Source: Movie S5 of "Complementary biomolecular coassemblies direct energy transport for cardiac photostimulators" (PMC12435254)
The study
The authors make films from peptides carrying light-absorbing electron donor and acceptor units, grow neonatal rat ventricular myocytes (NRVMs) or human stem cell-derived cardiomyocytes on them, and test whether pulsed light affects the cells without gene modification.

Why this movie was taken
It is the no-peptide control, NRVMs on a glass control substrate, recorded before light stimulation. Its partner movie shows NRVMs on glass during 415 nm light pulsed at 2 Hz. Other movies show NRVMs on peptide-coated films before and during light. Single panel, transmitted-light view of a cell layer; no fluorescent marker is mentioned, and the blue tint is not described as a signal. The light state is known only from the caption; nothing printed in the frames confirms it. The printed clock runs from 0 to about 301 s (about 5 min), with an original frame spacing of 34.135 ms; many frames in the file are repeats. Scale bar 100 µm.

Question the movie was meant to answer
What contractile activity, if any, do NRVMs on glass show without light stimulation, and where, how often and how regularly?

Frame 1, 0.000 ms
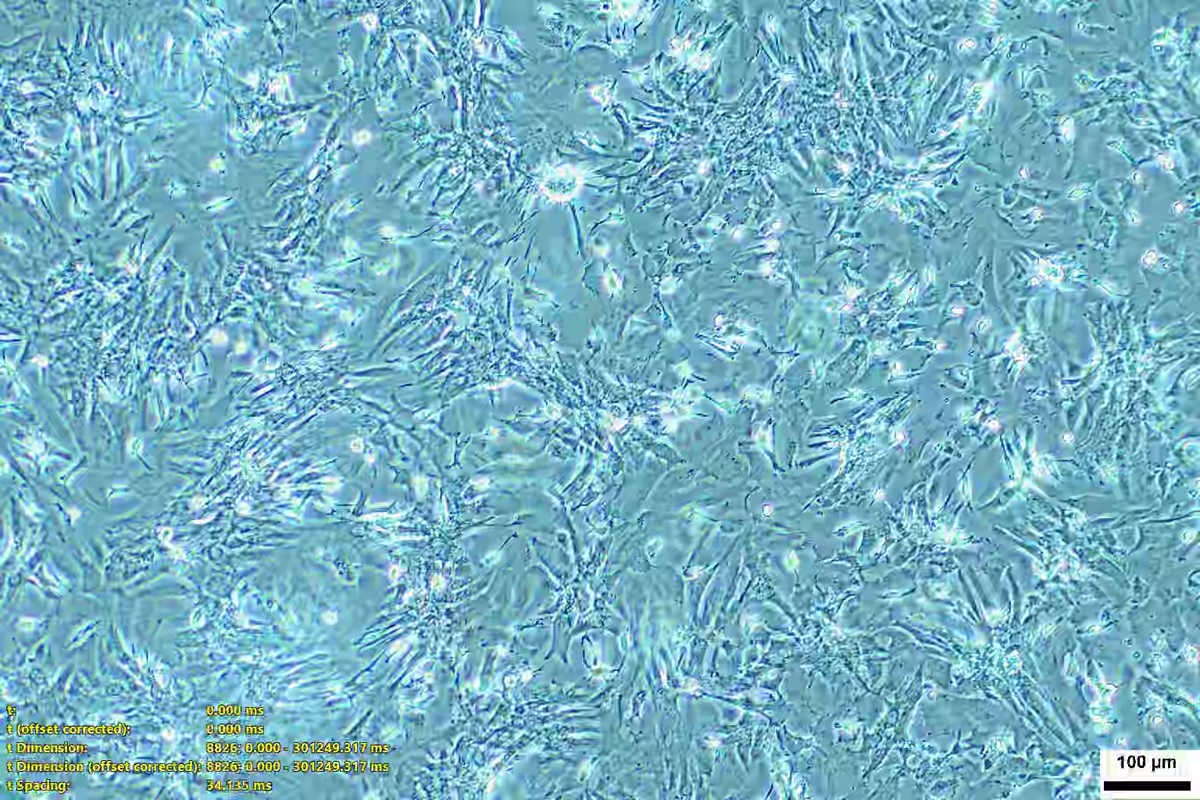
Neonatal rat ventricular myocytes have attached to glass and formed a patchy, interconnected layer. Dense, granular clusters send out bundles of elongated cells that meet neighbouring clusters, while flatter, low-contrast areas between them are probably thinly spread cells, perhaps including the fibroblasts that usually accompany such preparations, or exposed glass. The scattered round, bright bodies are probably loosely attached, dying or dead cells; without a marker, cell type and viability cannot be assigned.

In other NRVM cultures, immature myocytes often fire on their own. Pacemaker-like currents and spontaneous calcium release from the sarcoplasmic reticulum depolarise the membrane, L-type channels admit calcium, ryanodine receptors amplify it, and myosin pulls on actin until calcium is pumped away. Gap junctions pass the depolarisation on, so well-connected clusters can beat as one, whereas gaps or non-muscle cells slow or block spread.

With neither peptide nor, according to the caption, light, this recording asks what rhythm the cells generate themselves, the baseline for judging any effect of light. The spread, aligned cells show an established, adherent culture with plausible routes for mechanical and electrical coupling. One still frame cannot tell rest from mid-contraction, so beating, its rate and its synchrony remain open.

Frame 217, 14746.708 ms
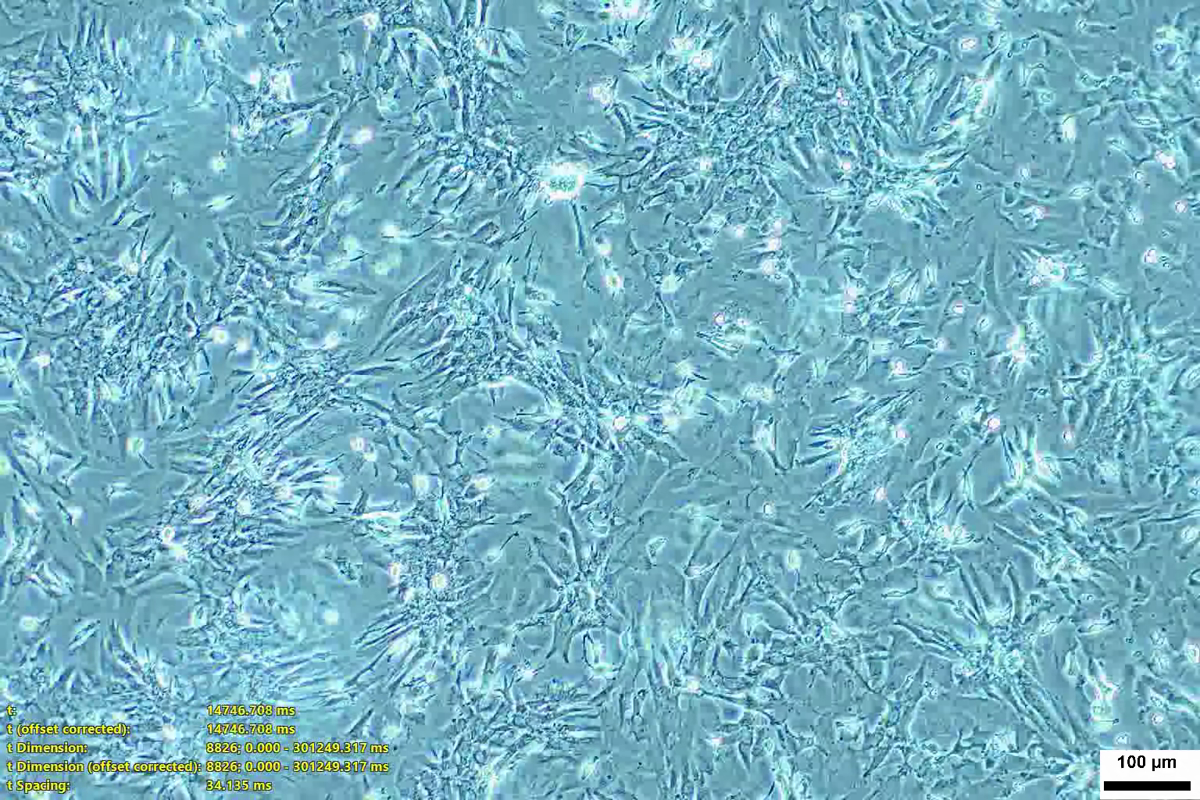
Myocytes contract once in these roughly 15 s, and only locally. At about 4.9 s a junction of fibrous cells near the border of the field draws in from several sides by about 2 µm. It has recovered about two thirds of the way half a second later and nearly fully within a few seconds. A short, convergent pull that relaxes is what a calcium-triggered twitch of a few coupled cells should look like; a peeling edge would not re-lengthen. In other NRVM cultures calcium is returned to the sarcoplasmic reticulum or extruded by sodium-calcium exchange within a few hundred milliseconds, so the slower end of the recovery probably reflects stretched neighbours and adhesions settling back.

The rest of the layer stays still. Either the impulse did not leave this junction, because gaps or non-muscle cells blocked it, or other cells shortened too little to be seen. The dense clusters, the bundles joining them and the thinly spread areas hold their attachments, with no lasting retraction, apart from a slight shift shared by the whole field.

Because recovery outlasts the half second between views, a similar beat elsewhere should have been caught. Most of the layer is therefore mechanically quiet, though not necessarily electrically silent.

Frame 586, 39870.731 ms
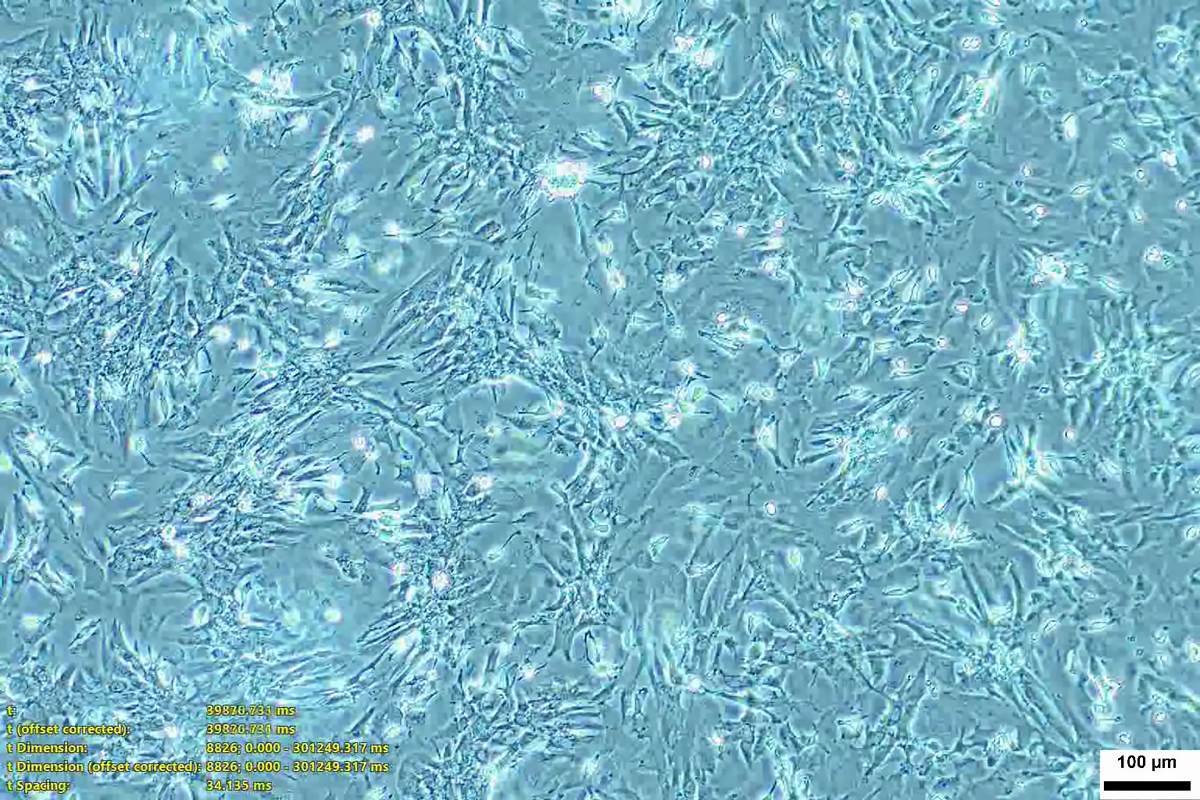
Two myocyte networks contract at about 29 s, nearly together. The edge network consists of dense clusters along one border of the field, on either side of a compact bright clump present from the start. The main network consists of the arched bundles, the central star-shaped junction and the clusters around the sparse areas. Cells in both draw toward many local centres by up to about 3 µm and have mostly re-lengthened half a second later, as in a twitch. The junction that contracted alone at 4.9 s is already drawn in half a second before the rest, so it probably started the beat, which could then spread through gap junctions.

At about 35 s the main network contracts again without the edge network. Coupling between them is therefore weak or intermittent; in other work, cardiomyocyte networks linked through fibroblasts can lose and regain synchrony (PMC3123623).

The first beat also coincides with the start of a failure. A small group beside a sparse area shifts abruptly at 29 s, does not return when its neighbours relax, and gathers steadily until about 39 s, with its edge drawn up and brightened. The contraction probably tore weak adhesions, after which resting actomyosin tension kept peeling the group; neither adhesion nor force is visible. The slow shift shared by the whole field is drift.

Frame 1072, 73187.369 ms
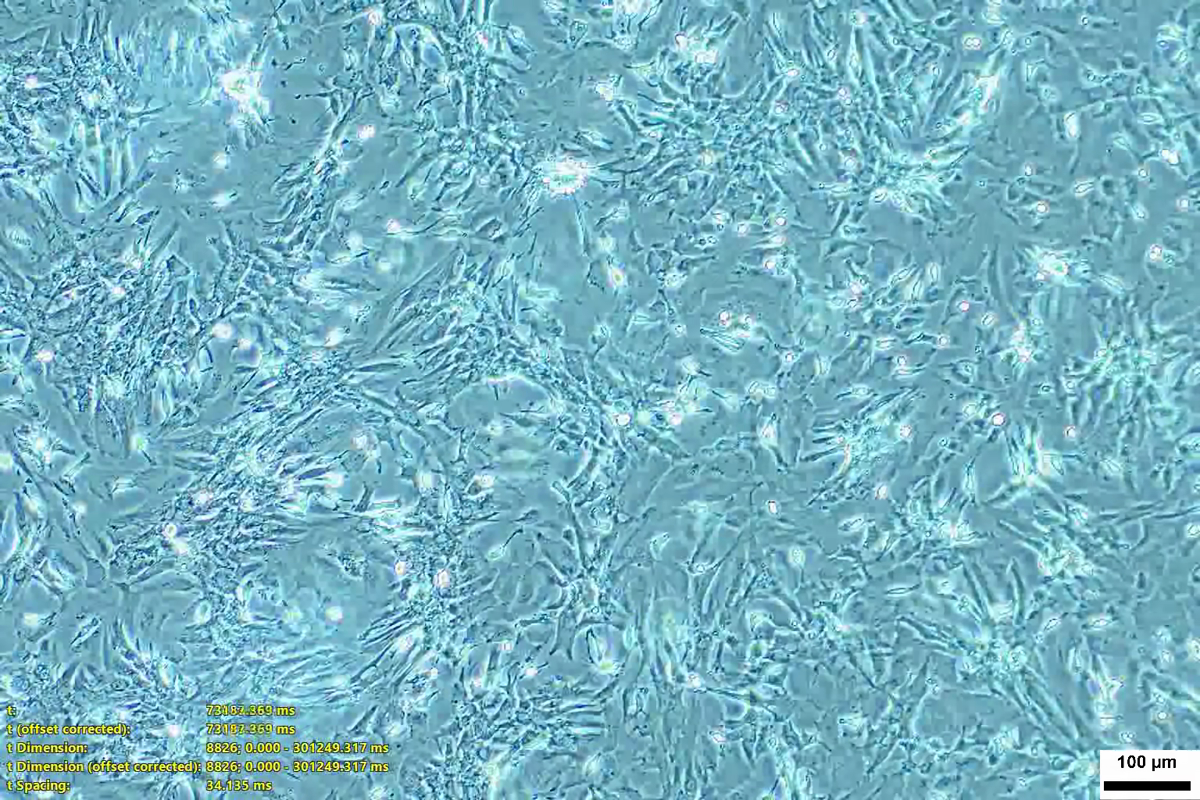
The edge network fires a burst while the main network stays still. Its cells are drawn toward their local centres by up to about 3 µm in views at about 58.4, 59.5, 60.6, 62.3, 63.9, 66.7, 68.3 and 71.1 s and lengthen in between. The spacing widens from about 1.1 s to as much as 2.8 s, so the burst seems to run down, although beats could fall between views half a second apart and eight is a minimum. An automatic focus that fires and then tires, or a re-entrant wave that stops, could do this; in other cardiac monolayers bursts often accompany spiral waves starting and ending (PMC4452796). Conduction evidently fails between the two networks.

The small group that began peeling at 29 s finishes its collapse between about 52 and 57 s. It loses the cable-like cell that still tied it across the sparse ground and becomes a compact, bright, star-shaped clump, leaving dark specks, probably adhesion remnants, on the ground it vacated. Neither network contracts during this step, so resting actomyosin tension on the few remaining anchors is probably enough to break them; calcium-overload contracture is an alternative. The clump does not re-lengthen, so it is not a beat, and neighbouring bundles keep their attachments.

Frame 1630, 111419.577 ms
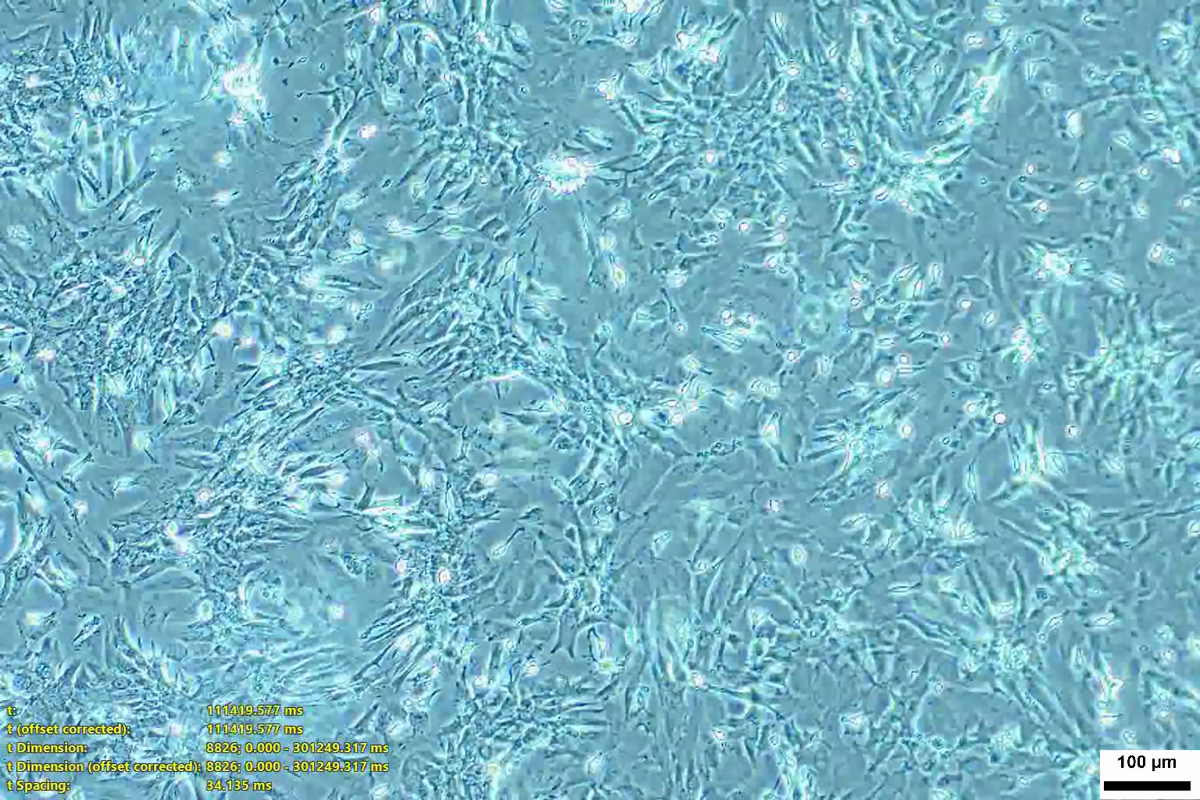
The edge network beats again, then falls silent. Its cells contract once at about 75 s and in a short run of about four contractions between 86.4 and 90.2 s, re-lengthening after each, while the main network stays still throughout. After about 91 s neither network moves up to 111 s. Earlier beats leave a small displacement that fades over a second or more, so views half a second apart should have caught full beats in this pause; weak or purely electrical activity could be missed. Firing in runs separated by long rests suggests an unstable pacemaker site rather than a steady one, though contraction alone does not show where the impulse starts.

The cluster that peeled from the glass stays a compact, bright clump, with dark specks still marking the ground it vacated and no protrusions visibly reclaiming it. It does not re-lengthen between beats, which fits loss of anchorage. Neighbouring bundles hold their positions, so the failure has not spread.

One rounded body drifts more than 100 µm between clusters on the opposite side of the field and passes over attached cells, which stay put. It is most likely a loose, possibly dead cell carried by the medium; its movement is not myocyte contraction.

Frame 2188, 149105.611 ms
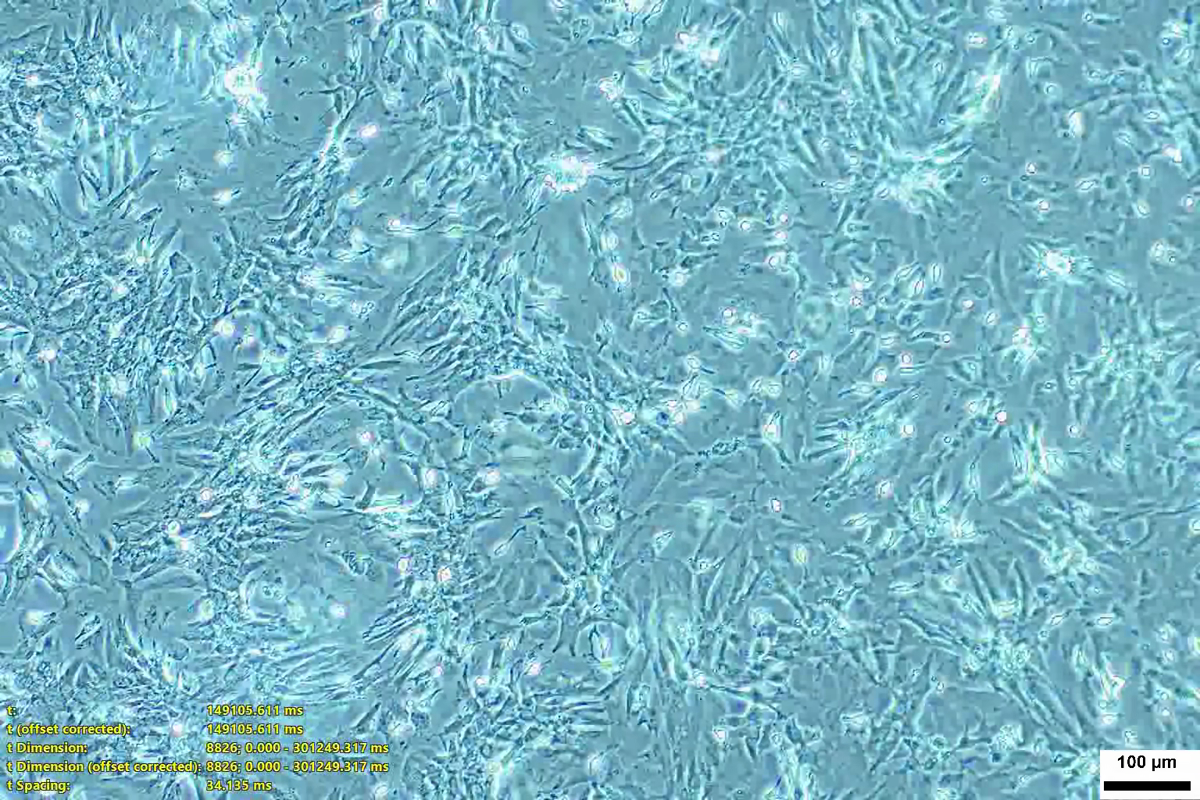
The edge network breaks a silence of nearly a minute. From 111 s until the last half second, both networks hold their shape and attachments, apart from a slight shift shared by the whole field. Then, at about 149 s, the edge cells draw toward their local centres together, by up to about 4 µm. The largest movement is in a dense cluster that now looks smoother and less fibrous, as cells would when they shorten and thicken. The pattern repeats the directions of this network's earlier contractions, so it is most likely a twitch started by a calcium rise rather than a focus change, which would not pull separate clusters toward separate centres. Relaxation is not yet seen.

The main network stays still during this beat, as it did during the earlier edge bursts, so the impulse again stays within one network. The long pause suggests that the pacemaking cells depolarise too slowly or irregularly to hold a rhythm; the movie does not report membrane voltage or calcium.

The peeled cluster remains compact, with specks still on the ground it left, and shows no visible respreading. No other group retracts in this interval, so resting tension and adhesion look balanced across the rest of the layer.

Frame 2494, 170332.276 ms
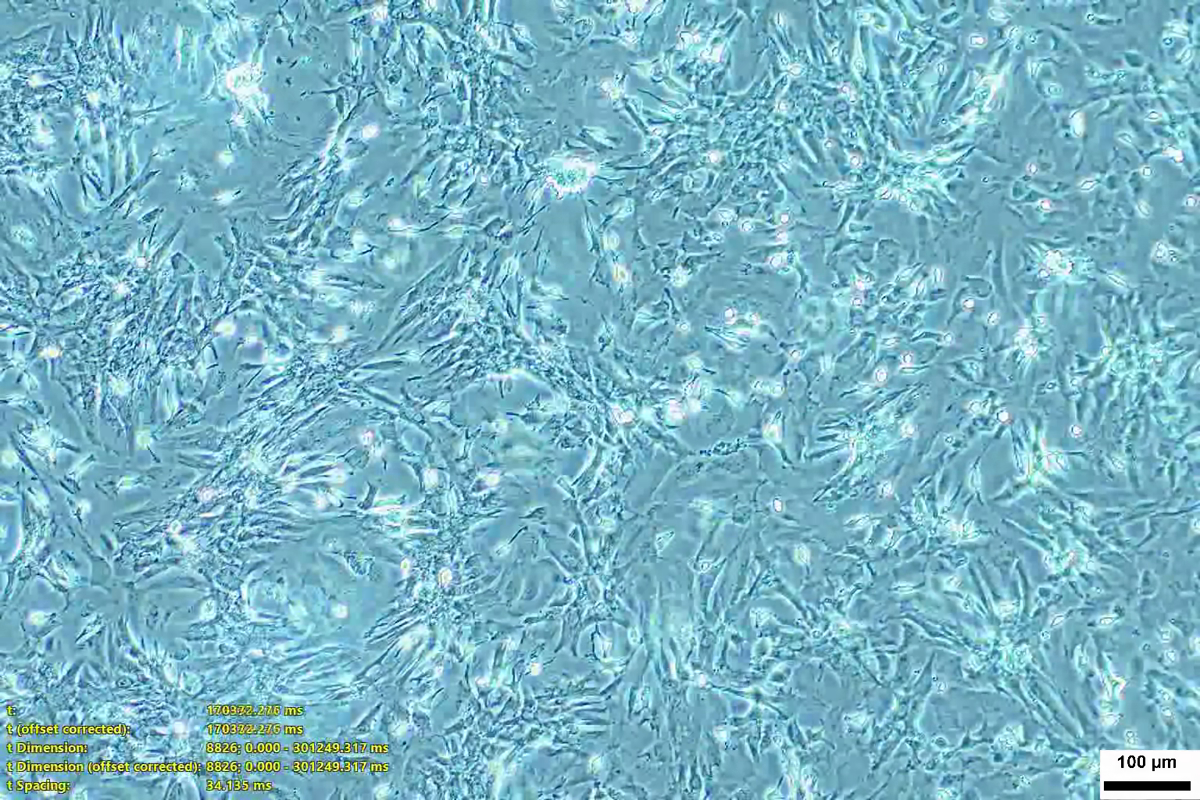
Both networks contract in this interval, and the main one breaks a silence of more than two minutes. The edge cells first re-lengthen from the 149 s beat, most of the way within half a second and the rest over a few seconds, which confirms a twitch. They contract again, less strongly, at about 158.3 s. The main network then shortens at about 162.2, 163.3, 168.9 and 170.0 s, by up to about 3 µm at its bundles and junctions, and relaxes between views. Part of it is already drawn in at 161.7 s, half a second before the full contraction, so recruitment across it may be gradual.

At 162.2 s the edge network moves too, at about a third of its usual amplitude, but not in the later contractions. This could be a weakly conducted beat, a passive mechanical pull or a contraction caught late. Loose coupling through thin bridges or non-muscle cells would explain why the networks sometimes share a beat and usually do not.

The peeled cluster stays compact, with specks on the ground it vacated. Respreading would need new actin-driven protrusions and fresh adhesions, probably over many minutes or longer, so its absence is unsurprising. Other attachments survive these beats.

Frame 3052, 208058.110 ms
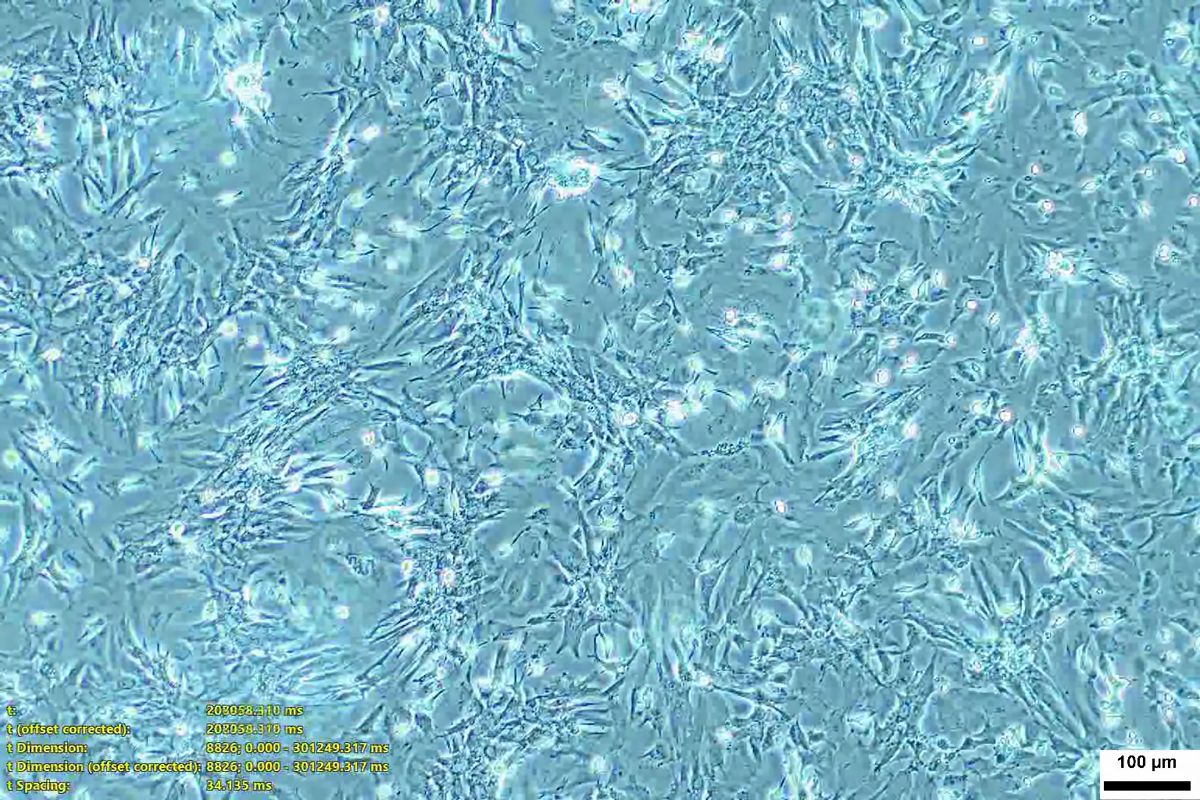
The main network ends its run of beats with one more contraction at about 171.6 s, drawing its bundles and clusters together by up to about 4 µm and relaxing most of the way within half a second. It then stays at rest to 208 s. The edge network contracts once by itself, at about 195.4 s and with about two thirds of its usual movement, and relaxes. Each network therefore still fires alone, probably from its own pacemaking cells, with conduction between them failing.

The pauses are real at this sampling. Earlier contractions left a displacement that took a second or more to fade, so views half a second apart should have caught any full beat between these two. Rest could mean that the cells are electrically quiet, or that they depolarise without shortening enough against stiff glass to be seen; the movie cannot separate these.

Between beats the dense clusters and the bundles joining them keep their shape and attachments, apart from a slow shift shared by cells and loose bodies. The peeled cluster stays compact, with specks still on the ground it vacated. A single full contraction of each network thus broke no further adhesions that can be seen.

